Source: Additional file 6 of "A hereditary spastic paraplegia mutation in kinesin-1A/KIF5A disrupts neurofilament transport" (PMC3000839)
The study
The authors culture cortical neurons from newborn (P0) mice and use live fluorescence imaging to test what a mutation in the motor protein kinesin-1A (N256S), found in the hereditary spastic paraplegia SPG10, does to neurofilament movement along axons.

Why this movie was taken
It is a control experiment on how microtubules are oriented in these axons, needed to interpret the direction of motor-driven movement. The neuron was transfected with YFP-EB1 only, with no added kinesin. EB1 binds the growing plus ends of microtubules, so a growing end can appear as a brighter moving spot or streak ("comet"); the movie is a single greyscale channel showing YFP. One axon is shown, 8-10 days in culture, by widefield epifluorescence. Proximal (towards the cell body) is left, distal is right. One-second exposures were taken every 2 s for 2 min; playback is 20 times real speed. The field is 42 µm wide; no clock or scale bar is printed.

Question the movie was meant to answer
In which direction or directions along the axon do growing microtubule ends move, and how fast?

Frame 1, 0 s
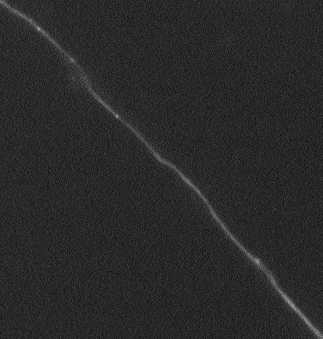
The axon is a thin process packed with overlapping microtubules, the tracks that kinesins and dynein use to haul cargo such as neurofilaments. Each microtubule has a dynamic plus end that switches between growth and shrinkage. EB1 recognises the freshly added, GTP-like tubulin at growing tips and falls off as that lattice matures, so YFP-EB1 should mark an end only while it grows. In other mammalian axons, plus ends point almost uniformly away from the cell body, which makes kinesin-1 cargo run anterogradely. The experiment tests whether that holds here, without added kinesin, by following which way the tips advance and how fast.

At the start, YFP-EB1 fills the whole stretch of axon, probably as a soluble pool plus some weak binding along microtubules, and growing tips must stand out above it. Small bright points in the proximal half are candidate tips. A broader bright patch sits farther distally where the axon looks slightly thicker, so it could equally be a local swelling holding more soluble protein, and the brighter distal stretch may likewise reflect volume or focus. The axon is continuous, without obvious beading or breaks. One frame cannot give polarity: only spots that travel will count as growing ends.

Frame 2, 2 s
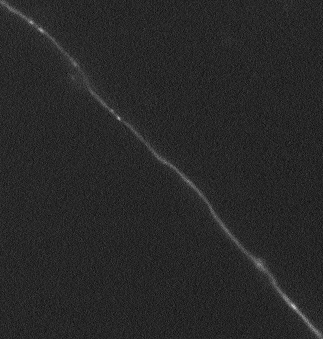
Several growing plus ends appear to be advancing away from the cell body. Three YFP-EB1 spots in the proximal half each lie roughly 0.3-0.6 µm farther distally than before, while the bend in mid-axon stays put, so the spots are moving within the axon and the axon itself is not drifting. That gives about 0.15-0.3 µm/s, a rough figure from one interval and 1 s exposures, but close to the 0.2 µm/s or so reported for human neurons grown from stem cells (PMC11699562). EB1 itself is probably not travelling: it binds each newly added stretch of lattice and leaves the older part behind.

A new spot has appeared behind the most proximal one, probably a microtubule starting or resuming growth; the nearby tip moving backward would require a much faster jump. The distal patch's bright centre also shifts about 0.5 µm distally, as far as the comets do, so it could be another growing tip seen inside a thicker or slightly defocused stretch, not simply a fixed swelling. Farther distally, a compact spot now stands out, perhaps another tip. No clear retrograde movement is visible, though one step cannot establish uniform polarity.

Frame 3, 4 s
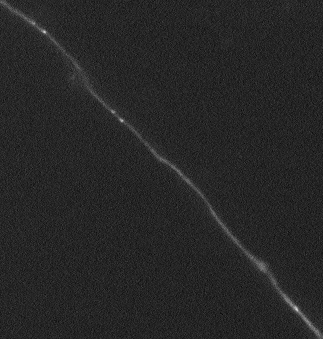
Growing plus ends keep advancing away from the cell body. Both YFP-EB1 spots in the most proximal pair, the mid-axon spot and the compact distal spot have each moved about 0.3-0.5 µm farther distally while the axon's bends stay put, giving roughly 0.15-0.25 µm/s. The rear spot of the proximal pair has moved forward with its neighbour, supporting the idea that it is a separate growing tip, and the distal spot now counts as one too.

A second spot has sharpened about 1.6 µm behind the mid-axon tip, probably another microtubule starting or resuming growth, or a faint comet coming into focus. The spot between these groups has faded but still lies about 0.4 µm farther on, just entering the kink, where the axon itself looks blurred. Its microtubule is therefore probably still growing and leaving focus.

The distal patch's bright centre has moved another 0.5 µm, at the same pace as the comets. That favours a growing tip passing through a broad or blurred stretch of axon; a moving bulge cannot be excluded from two steps. No spot clearly moves retrogradely.

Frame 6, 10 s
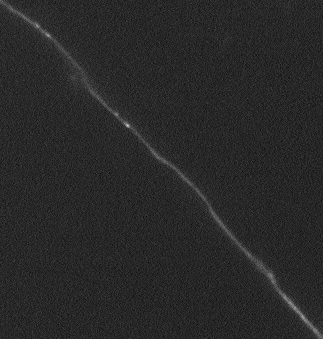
Growing microtubule ends still travel only away from the cell body, but they now differ in speed, as expected if each tip polymerises independently. The mid-axon YFP-EB1 comet covers about 1 µm in 6 s (roughly 0.17 µm/s), while the leading tip of the proximal pair manages only about 0.7 µm (0.11 µm/s), so the earlier rates do not hold throughout.

The faint spot behind the mid-axon comet also creeps distally, supporting a second growing end, though it dims and falls farther behind. The distal comet advances about 1 µm by 8 s, then dims sharply by 10 s, although a faint spot remains about 0.5 µm farther along its path. Its microtubule is therefore probably still growing, with a smaller EB1-binding cap or slightly out of focus.

The bright centre of the distal patch moves about 1.5 µm distally (0.25 µm/s) and becomes more compact, while the diffuse haze it started from stays behind. That fits a growing tip emerging from a locally broad or blurred stretch of axon better than a bulge or large organelle travelling along it.

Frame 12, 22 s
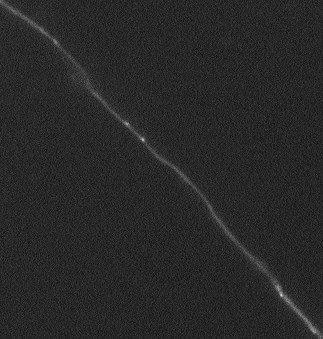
Growing plus ends keep extending away from the cell body, and with longer tracks than before the one-way pattern is stronger: no YFP-EB1 spot moves steadily backward. The mid-axon comet advances about 2.7 µm in 12 s (0.23 µm/s), while the tip behind it brightens again and covers 1.8 µm (0.15 µm/s), so it is still growing but falling farther behind. The leading proximal tip is slower still, near 0.1 µm/s, and the one behind it only about 0.07 µm/s. Neighbouring microtubules thus add tubulin at different rates within the same axon.

The comet that left the distal haze keeps moving, covering about 2 µm in 12 s (0.16 µm/s) while the haze stays where it was. It is therefore most likely a growing tip and not a travelling bulge. By 18 s a sharper comet has appeared just ahead of it, and it moves distally at roughly 0.15 µm/s. It could be a rescued or new microtubule, or a tip previously hidden in the surrounding signal.

The comet that dimmed at 10 s is bright again from 12 s on the same path, at about 0.19 µm/s towards the field's distal end. Its microtubule kept growing through the dim spell, so the dimming was a change in its cap or its focus and not catastrophe.

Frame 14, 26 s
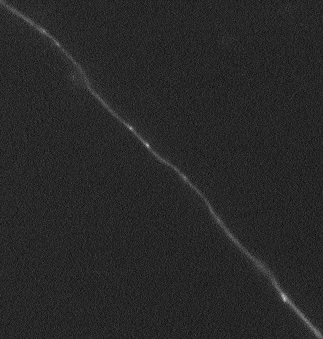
Microtubule growth continues one way, away from the cell body. The mid-axon YFP-EB1 comet advances about 0.9 µm in 4 s (0.23 µm/s), and the tip behind it about 0.8 µm (0.2 µm/s). Their gap stays near 3 µm, so the rear tip is now almost keeping pace instead of clearly falling behind. The leading proximal tip remains slower, near 0.1 µm/s, and the rear tip of that pair brightens while still growing slowly, at about 0.08 µm/s.

From 24 s a faint spot appears about 7 µm ahead of the mid-axon comet, just past the bend. It has barely moved, so it is not established as a growing end; a fixed brighter patch of axon is as likely.

The sharp distal comet advances at about 0.15 µm/s. The tip that came out of the distal haze closes the last gap and merges with it, a faster microtubule catching up, though widefield imaging cannot separate them any longer. The comet near the field's distal end is less than 1 µm from the edge at 24 s, so its loss by 26 s is most simply explained by the tip growing out of view.

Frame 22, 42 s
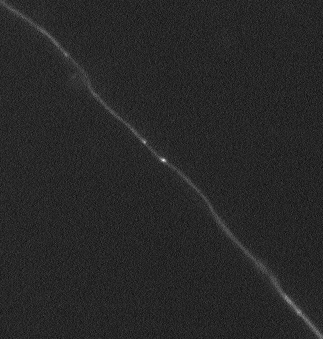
Growing plus ends still advance only away from the cell body, but individual tips change pace. The mid-axon YFP-EB1 comet slows to about 0.1 µm/s between 28 and 36 s and dims, then covers 1.5 µm in 6 s (about 0.25 µm/s) and is brightest at 42 s. A larger GTP-like cap during faster growth probably binds more EB1, though focus may contribute. The tip behind it also slows around 32-36 s; their gap narrows slightly, then reopens to about 3.4 µm.

The rear tip of the proximal pair has sped up, averaging about 0.16 µm/s to 38 s, when it is the brighter of the two. It then almost stops and dims until it can barely be detected at 42 s, which looks like a pause, though catastrophe is not excluded. The leader, hardly visible near 36 s, is clear again and still averages 0.11 µm/s.

The faint spot past the bend fades without travelling, so it is not evidence of a growing end. The distal comet dims but advances at roughly 0.17 µm/s, leaving a brighter stretch behind, possibly a second tip. The diffuse haze farther back stays put, which favours a local widening or defocus there.

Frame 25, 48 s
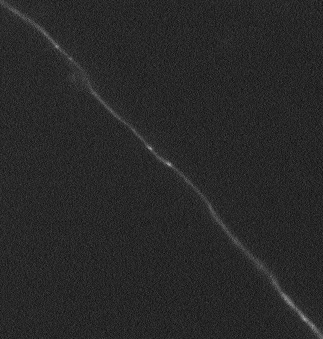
Growing plus ends still extend only away from the cell body. The mid-axon YFP-EB1 comet slows again, covering about 0.9 µm in 6 s (0.15 µm/s, from roughly 0.2 falling towards 0.1), and dims as it does. That fits slower growth leaving a smaller EB1-binding cap, although focus could contribute. The tip behind it averages about 0.18 µm/s, so their gap narrows only slightly, to 3.3 µm.

The slow proximal leader continues at about 0.14 µm/s. By 46 s a spot brightens roughly 2.4 µm behind it, only about 0.3 µm beyond where the rear tip of that pair dimmed, and it lies 0.2-0.3 µm farther distally at 48 s. It is most simply the same microtubule resuming growth after a pause of several seconds; a new end starting at the same place is possible but less likely.

The distal comet advances at about 0.2 µm/s. A faint spot emerges about 1.4 µm ahead of it at 44 s and moves on at a similar rate, so it is probably another tip. The brighter stretch behind stays put, so the suggested second growing tip there now looks unlikely.

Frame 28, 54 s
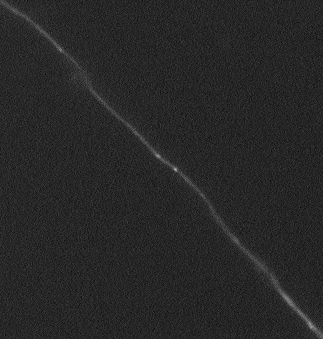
Plus-end growth remains anterograde, but the ranking of tips has changed. The rear mid-axon tip is now the faster of the two, extending about 1.4 µm in 6 s (0.24 µm/s) against roughly 1.1 µm (0.18 µm/s) for the leader, so their gap shrinks to about 3 µm. The rear YFP-EB1 spot nevertheless becomes somewhat dimmer, while the slower leader sharpens after dimming briefly. Over a few seconds, focus or the tip's depth in the axon can evidently mask the link between cap size and growth rate.

The rear proximal tip that brightened at 46 s, though faint at 50 s, lies about 0.7 µm farther distally by 54 s (0.11 µm/s), so its growth has resumed. The leader of that pair is lost by 52 s as it nears the blurred kink, through pause, catastrophe or defocus.

The distal comet travels at about 0.2 µm/s towards the end of the field, leaving the brighter stretch behind it stationary, as expected for a local thickening.

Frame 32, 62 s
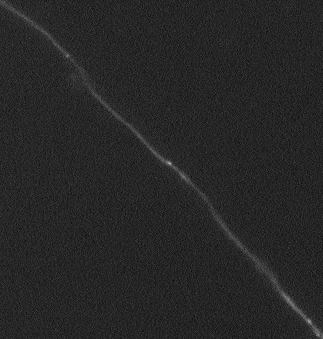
Microtubule ends still grow only anterogradely, and the two mid-axon tips now differ more clearly. The rear tip keeps adding tubulin at about 0.22 µm/s for 8 s, and its YFP-EB1 comet sharpens again. The leader covers about 1 µm by 58 s (0.25 µm/s), then slows to roughly 0.1 µm/s and spreads into a dim streak by 62 s. It is probably slowing towards a pause as its EB1-binding cap shrinks, though defocus could add to the dimming. It slows where a faint spot stood still at 24-28 s, which may be a local obstacle or chance. Their gap narrows to about 2.5 µm.

The rear proximal tip that brightened again at 46 s extends at about 0.15 µm/s, so its earlier stop was only a pause. Beyond the bend, a faint spot creeps distally at about 0.1 µm/s before fading by 62 s, a weaker candidate.

The distal comet nears the field's end by 60 s. At 62 s another spot lies about 2 µm behind it. Since signal also remains farther distally, this is more likely a second, newly visible tip than a reversal, but its direction is untested.

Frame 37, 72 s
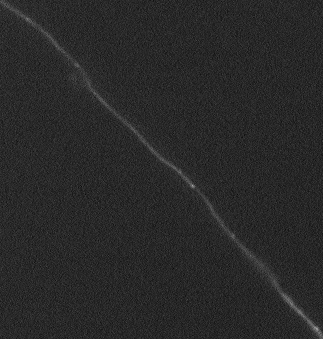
Microtubule growth stays anterograde, and one apparent pause turns out to have been brief. The mid-axon leader's YFP-EB1 comet sharpens again by 64 s and advances about 1.7 µm in 10 s (0.17 µm/s), so the dim streak at 62 s did not lead to a sustained stop. Its cap may have shrunk briefly, or the tip may have left focus. The tip behind grows at about 0.19 µm/s to 70 s, narrowing the gap to roughly 2.2 µm, but its comet is hardly detectable at 72 s; cap loss or defocus could explain this.

The proximal tip speeds up slightly to about 0.18 µm/s. It dims as it enters the kink, where the axon itself is blurred, so the dimming there probably reflects focus and not a smaller cap. The distal spot first seen at 62 s advances at about 0.14 µm/s, confirming a separate anterograde tip rather than a reversal. At 64 s another comet emerges from the distal edge of the stationary bright stretch and moves about 0.8 µm in 4 s before fading.

From 68 s, faint spots appear near the proximal end and beyond the bend. They may be new or rescued ends, but have moved too little to establish direction.

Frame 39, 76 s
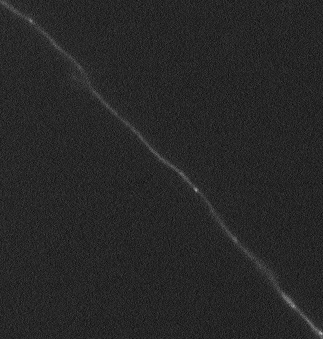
Microtubule growth remains anterograde, and both faint spots first seen at 68 s now qualify as probable growing ends. The proximal one brightens and advances about 0.5 µm in 4 s, and the one beyond the bend about 0.6 µm, so they grow at roughly 0.12-0.15 µm/s. The mid-axon leader's YFP-EB1 comet keeps almost the same pace (0.16 µm/s), while the distal tip extends at about 0.2 µm/s to the field's end. Tips spread along the axon thus share one polarity, consistent with plus ends pointing away from the cell body.

Behind the leader, a weak spot creeps on at only about 0.08 µm/s, so the rear tip has slowed sharply, from 0.19 µm/s, and lost most of its EB1. The older proximal tip fades by 74-76 s, but faint signal continues along its path into the blurred kink, so it is probably still growing out of focus. At the distal edge of the stationary bright stretch, a compact spot sharpens by 76 s, near where another comet emerged at 64 s; it is perhaps a new or rescued end, or one that was hidden in that bright signal. Its direction is untested.

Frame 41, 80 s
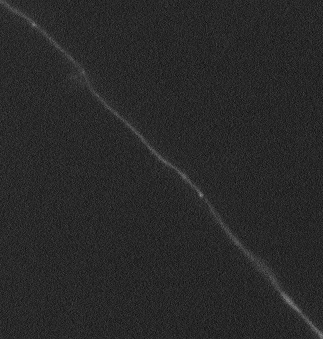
Microtubules keep extending only away from the cell body, and the mid-axon leader has sped up slightly: its YFP-EB1 comet advances about 0.85 µm in 4 s (0.21 µm/s, up from 0.16) while becoming a little dimmer, too short a spell to separate cap size from focus. The newer proximal tip continues at about 0.16 µm/s.

The weak spot behind the leader creeps about 0.4-0.5 µm distally, so that microtubule is still growing slowly, although the gap widens to roughly 3.3 µm. At the edge of the bright distal stretch, the compact spot shifts about 0.4 µm distally by 78 s, then blurs into the surrounding signal; that supports an anterograde tip, but only from one step. The probable tip past the bend dims after another 0.4 µm, through pause or defocus, and the most distal comet has probably grown out of view.

A faint spot stands out at the proximal kink by 80 s. It lies where the older proximal tip should be if it kept growing at about 0.15 µm/s since 72 s, so it is most likely that tip crossing the blurred kink; a new end there is less likely.

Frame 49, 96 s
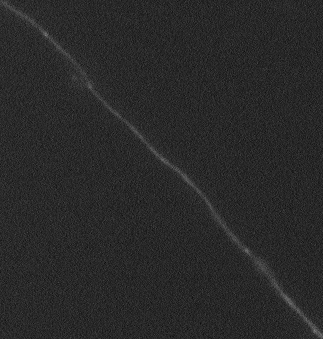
Microtubule growth remains anterograde, but the long-tracked mid-axon leader has probably stopped growing. Its YFP-EB1 comet advances about 1.1 µm by 88 s (0.13 µm/s), is barely visible at 90 s and gone from 92 s. Another comet farther along stays sharp then, so a general focus loss is unlikely; pause or catastrophe fits better. Shrinkage itself would be invisible, because EB1 leaves shortening ends. The tip behind it had crept on to about 84 s before fading as well, close to where the leader slowed around 62 s.

At 84 s a comet brightens past the bend, close to where the tip there dimmed at 80 s, and from 86 s it extends about 1.3 µm in 10 s (0.13 µm/s). It is probably that microtubule resuming growth, though a new end is possible. The compact spot at the edge of the bright distal stretch travels about 1.4 µm by 90 s, confirming a growing end.

The newer proximal tip averages about 0.12 µm/s. The older one crosses the kink, coming out about 2 µm farther distally by 96 s despite fading almost completely at 90-92 s, while another spot comes and goes behind it, itself moving about 1 µm distally between 84 and 90 s.

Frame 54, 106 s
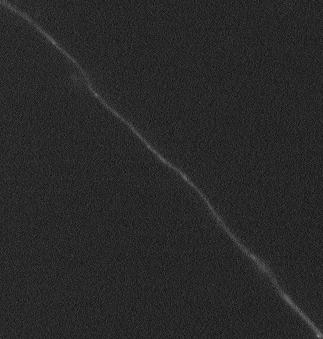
Microtubules still grow only away from the cell body, and the tips now under way run at similar rates. The proximal YFP-EB1 comet advances about 1.5 µm in 10 s (0.15 µm/s), recovering from its slower spell. A new spot sharpens behind the kink at 100 s and moves about 0.6 µm distally by 104 s before fading, so a second tip there is likely, from rescue, nucleation or entry into focus.

The tip just past the kink is bright and advancing at 100 s, almost disappears at 102-104 s, then shows again only about 0.5 µm farther on. It probably slowed or paused briefly, though another tip could have replaced it.

The comet beyond the bend slows from about 0.17 to 0.12 µm/s and is a weak smear by 106 s, at the near edge of the stationary thickening. Its cap may be shrinking as growth stalls, but the diffuse signal there could also hide it. In mid-axon, a faint spot may be advancing, too patchily to count.

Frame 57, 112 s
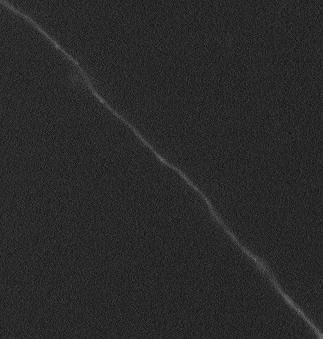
Growing plus ends continue to extend only away from the cell body, now most clearly in the proximal third of the axon. The tip just past the kink has resumed fast growth: its YFP-EB1 comet sharpens and covers about 0.8 µm between 106 and 110 s (0.2 µm/s), then moves only another 0.1-0.2 µm as it dims by 112 s. This supports the view that the near-disappearance at 102-104 s was a brief slowdown, although a replacement tip remains possible. The more proximal tip slows from 0.15 to about 0.1 µm/s, so neighbouring microtubules still change pace independently.

A faint spot reappears just behind the kink and creeps only about 0.4 µm in 6 s, perhaps the earlier tip there growing slowly. Mid-axon spots brighten and fade without a consistent path, so they establish no direction. The comet beyond the bend has nearly vanished at the near edge of the stationary thickening, but a faint spot about 0.3 µm farther on at 112 s suggests that its microtubule has slowed to about 0.05 µm/s and not been lost; the diffuse signal there makes this uncertain.

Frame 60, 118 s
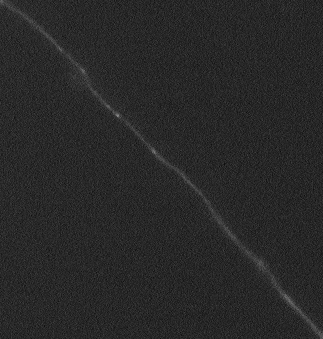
Microtubule growth is still exclusively anterograde, and five plus ends are now extending through the proximal half. At 114 s several YFP-EB1 comets sharpen together, so a small focus change probably revealed some of them; synchronous nucleation is less likely. The tip past the kink covers about 1.1 µm in 6 s (0.2 µm/s), dimming after 114 s. A second comet ahead of it becomes the brightest, advancing about 0.6 µm in 4 s. A mid-axon comet grows at about 0.15 µm/s, and one at the kink at about 0.2 µm/s, so the spot there now qualifies as a growing end. The most proximal tip is slower but steady, near 0.1 µm/s. Farther out, the comet beyond the bend reappears at 114 s about 0.4 µm on, inside the stationary thickening, so its microtubule probably resumed growth there.

Over the movie, clear tips advance distally, mostly at 0.1-0.25 µm/s, consistent with plus ends pointing away from the cell body. Kinesin-1 cargo should therefore run anterogradely here, although this is one axon and EB1 does not report non-growing microtubules.

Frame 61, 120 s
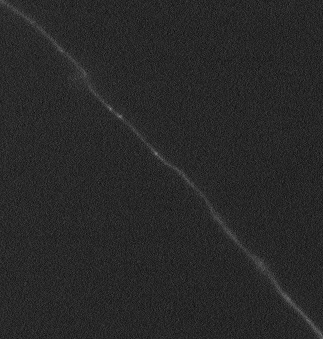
At least four plus ends in the proximal half are still extending away from the cell body as the movie ends. In the last 2 s, the tip past the kink advances roughly 0.4-0.5 µm and its YFP-EB1 comet sharpens. The brighter comet ahead and the mid-axon comet each move about 0.35 µm, or 0.17-0.18 µm/s. The closely spaced pair remains resolved about 1.6-1.8 µm apart, supporting two separate growing microtubules.

The kink signal spreads and dims, but its peak lies about 0.4 µm farther on, in the blurred part of the axon, so that tip is probably still growing and leaving focus. The most proximal spot is faint and about 0.2 µm farther along its path. The distal thickening stays in place without a distinct comet emerging.

The movie closes with no convincing retrograde comet, consistent with plus-end-distal polarity. Kinesin-1 moves towards plus ends, so it should carry cargo anterogradely here, whereas retrograde movement would probably require dynein. The mutation's effect itself is not tested here.

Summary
Axonal microtubules grow by adding tubulin at their plus ends. EB1 binds only the fresh cap, so a YFP-EB1 comet marks a growing end and disappears when growth stops. Throughout the 2 min, several ends grew at once, and every comet that could be followed moved away from the cell body. From 0 to 88 s, one mid-axon tip extended about 16 µm at an average of roughly 0.18 µm/s, with slow spells near 28-36 and 62 s. It faded at 90 s and was gone by 92 s, probably through pause or catastrophe. A second tip trailed it, slowed sharply after 70 s and was lost after about 84 s. A proximal tip can probably be followed almost throughout, from 2 to 120 s: it covered about 15 µm at 0.13 µm/s, with an apparent pause near 40-44 s and dim passages at the kink and just beyond it. Other comets crossed the distal stretch during most of the movie; the patch that seemed to be a moving bulge at the start was most likely one of them, passing through a stationary blurred or thick segment. New tips appeared proximally from about 66 s, and at least four were still growing there at 120 s. Neighbouring tips changed speed independently, while the axon's bends and distal thickening stayed put. With this polarity, kinesin-1 should carry cargo anterogradely.

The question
Growing ends moved anterogradely, mostly at 0.1-0.25 µm/s; eight long tracks averaged 0.10-0.19 µm/s. Human stem-cell-derived neurons average about 0.2 µm/s (PMC11699562). For direction, the movie answers clearly for this axon. The mid-axon pair is well resolved at 22 s and lies much farther distally by 62 s, each tip having covered 7-8 µm (0.18-0.19 µm/s). The comet beyond the bend (86-96 s) and the proximal tips (112-120 s) agree, and no spot moved steadily backward, though a very faint backward comet could be missed. Speed is answered only approximately, because 1 s exposures, 2 s sampling, overlapping comets and fading limit tracking; the axon's YFP signal also falls by about half, probably through bleaching. Uniform polarity is well supported but not proven: only about 20 comets were seen, and EB1 does not report stable microtubules.

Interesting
1. Some places recur. Both mid-axon tips slowed at the same spot just past the bend, the leader near 62 s and the rear tip from about 72 s, where a faint stationary signal stood at 24-28 s. At the far edge of the bright distal stretch, two comets emerged at almost the same point, at 64 and 76 s. These may be pause and rescue or nucleation sites, perhaps at organelles or presynaptic sites. Confidence is low, since only two tips mark each site and bright local signal can hide tips. Longer kymographs with mitochondrial, presynaptic and γ-tubulin markers would test it.

2. Fading comets often came back on the same path: a distal comet dimmed at 10 s, the older proximal tip at 40-44 and 90-92 s, and the comet beyond the bend at 80 and 108-110 s. Where the axon is blurred, as at the kink, this is probably focus; the slower steps near 42, 80 and 108 s look like real pauses. I am fairly sure that these are mostly the same microtubules, not replacements. Fast three-dimensional imaging with labelled tubulin would show it directly.

3. Comets tended to be brighter when growing faster: over 8 s windows the link was strong in the rear mid-axon tip and the comet beyond the bend, weak or absent in several others, and broken in single intervals such as 54 s. EB comet size scales with growth rate in other cells (PMC13322201) and across mutants in fly axons (PMC8284659), so a larger cap is the likely cause. I am moderately sure, because focus also changes brightness.

